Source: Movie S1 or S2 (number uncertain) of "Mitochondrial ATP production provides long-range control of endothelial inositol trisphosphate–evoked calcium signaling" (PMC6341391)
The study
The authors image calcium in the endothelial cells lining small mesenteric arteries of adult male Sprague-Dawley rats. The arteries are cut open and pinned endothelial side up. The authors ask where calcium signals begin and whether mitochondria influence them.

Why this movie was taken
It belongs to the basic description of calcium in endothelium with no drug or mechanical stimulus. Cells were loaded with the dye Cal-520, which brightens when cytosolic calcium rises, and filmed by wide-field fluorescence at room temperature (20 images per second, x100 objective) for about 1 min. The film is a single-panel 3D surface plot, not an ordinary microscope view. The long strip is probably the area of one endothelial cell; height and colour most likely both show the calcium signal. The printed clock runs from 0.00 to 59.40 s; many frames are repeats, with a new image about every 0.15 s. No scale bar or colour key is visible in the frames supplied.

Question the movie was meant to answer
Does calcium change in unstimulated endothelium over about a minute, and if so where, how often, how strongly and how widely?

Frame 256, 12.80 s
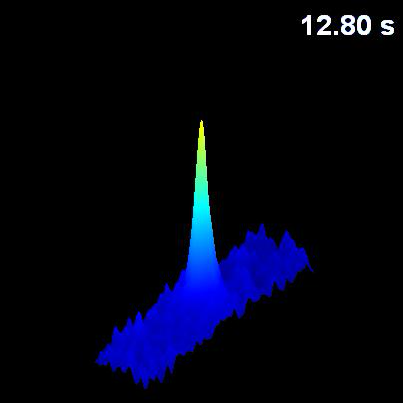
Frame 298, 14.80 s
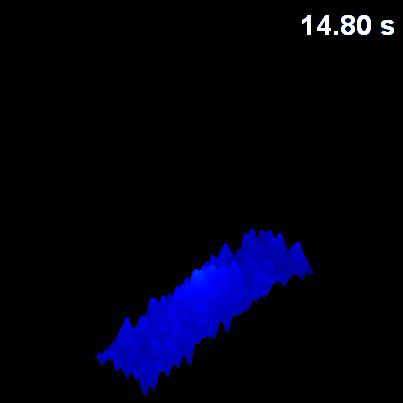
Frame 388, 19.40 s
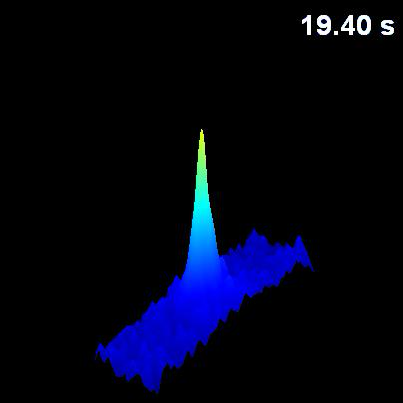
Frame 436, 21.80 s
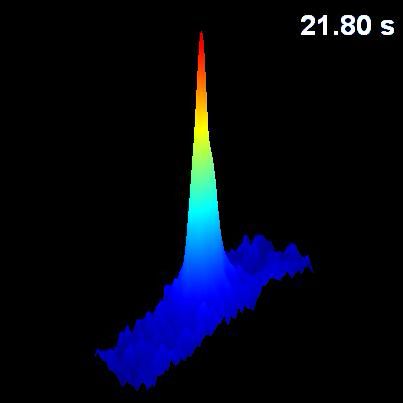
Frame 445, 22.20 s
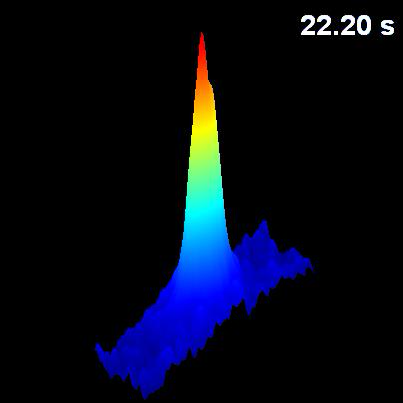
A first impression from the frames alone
One-way partnership: main site leads, neighbour follows and outlasts it, apparently without failures. Seen: a second crest or shoulder on the same side accompanies the main peak at 13.1-13.6, 17.0, 19.8-20.4, 22.0-22.2, 30.5, 39.0, 50.5-51.2 and 58.5-59.4 s. Where order can be read, the main site is first by a few tenths of a second; the neighbour then falls more slowly and can end up taller (20.4, 27.2, 35.6 s). No sampled image shows the neighbour starting an event alone. Inference: a sensitive trigger site may drive a less excitable site with longer openings, for example through calcium-induced opening of IP3 receptors. Caution: coupling with no clear failure over about fourfold main-peak height is also what passive spread into a slow-clearing or thicker pocket would give. A neighbour taller than the main site argues against spread alone.

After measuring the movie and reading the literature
Calcium burst reaches further on one side
In one resting artery-lining cell, calcium from one spot reached both sides almost equally in four of six brief events, but in the single long burst the signal on one side exceeded what spreading predicts, so extra release there is likely although its cause was not tested.

What cannot be settled comes first: this is one cell with one long burst, and no manipulation exists to test why the second region lights up. The claim is about signal, not mechanism.

The first reader saw a neighbour follow a main calcium site, apparently without failures. The crest is real, about 5 um along the cell, and the companion movie shows it in plain fluorescence. The main site leads in 12 of 12 events. The key control is an equally distant region on the opposite side, with no crest. It also lags in 11 of 12 events, and in four of six brief events it rises nearly as much as the neighbour, ratio 1.06-1.10. Lag and reliability are therefore what spreading calcium gives. Two claimed extras fail in fluorescence: the neighbour is in no frame significantly brighter than the main site, and its fall is not consistently slower than the mirror's.

Something is still left over. At 22-25 s of the burst the neighbour/mirror ratio reaches 1.36. Predicting each brief event from the others leaves errors of -3.5 to +1.2 counts; the burst leaves +9.5, against +2.9 at the mirror. Two-source diffusion fits beat one-source and mirror-source fits. The excess is a broad patch centred about 8.5 um away, not on the crest itself.

Several results weaken a neat story. Two brief events, at 16 and 19 s, have ratios of 1.21-1.26, as high as late burst phases. The fitted second source is graded and never clearly silent when thickness is free. The mirror side is underpredicted in the burst too. Another site the authors circle lies at the edge of the patch and fired before the main event at 16.5 s. Nonlinear buffering was not modelled, and main-site pixels clip slightly. I put active extra release at 0.6.

The bottom-left follower answers in 2 of 4 leader events, but the paper reads events there as spread between cells, so it is not a repeat.

The source paper plots the lobe in Fig. 1D and the twin crest in Fig. 1E and describes partial waves from a single site. Figures 2 and 7 and the supplement add nothing on it. Recruitment of adjacent receptors, favoured by long release, is known. What remains new is the opposite-side control in one burst.

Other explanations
(a) Passive spread with uneven thickness or slow clearance only, 0.2. For: lag, no failures, symmetry in 4 of 6 brief events, small resting-fluorescence dip near +2.6 um, free-thickness one-source chi2 1.23, burst underprediction on the mirror side too. Against: one-sided excess at 22-25 s. Calcium-dependent (nonlinear) buffering or clearance was not modelled and remains open.
(b) Another known site supplying the excess, 0.1. The site near (120,103), circled by the authors, rises at 15.4-15.6 s, before the main event at 16.5 s, and the 16 s event is therefore contaminated. Its own excess at 22-25 s is 4.9 counts, less than the 12.4 at +14 px, so it is not the centre, but overlap is not excluded. The site near (113,127) has none (-0.1).
(c) Clipping or dye compression of the main signal, 0.05 alone. 8% of main pixels >=250 at 21.5-23 s, 3.6% at 23-25 s. It distorts filters built on the main site but not neighbour/mirror.
(d) Obligatory one-way partnership as written, 0.05. Brief events show little beyond spread in 4 of 6; a neighbour always weakly active cannot be fully excluded given the free-thickness fit.

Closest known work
Nearest: PMC6341391 (source, opened): same cell and lobe plotted, partial waves described; it does not separate spread from extra release or use the opposite side as control. That control, in one burst of one cell, is all that is left as new. PMC10706333 (review, passages opened): local endothelial events recruit adjacent IP3 receptors and build waves; same mechanism, no paired-region measurement in passages read. PMC4288706 (passages opened): model and Xenopus data in which long release events are those able to trigger neighbouring clusters; same logic, different cell. PMC7253181: abstract only. PMC140189 and PMC2230929 could not be opened, so prior description there is unchecked.

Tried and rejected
Repeated images and drift as causes. Lag as evidence of triggering: mirror lags too. Neighbour taller than main, and slower fall: not supported in fluorescence. My own first wording, 'only during the long burst': withdrawn, because 2 of 6 brief events and the fitted source are graded. My use of the bottom-left pair as a second example: withdrawn, since the paper reads it as spread between cells. Diffusion grid edge: extended to 60-100, one source still worse (2.5 v 1.4-1.9). Nonlinear buffering and 2D cell shape: not modelled.

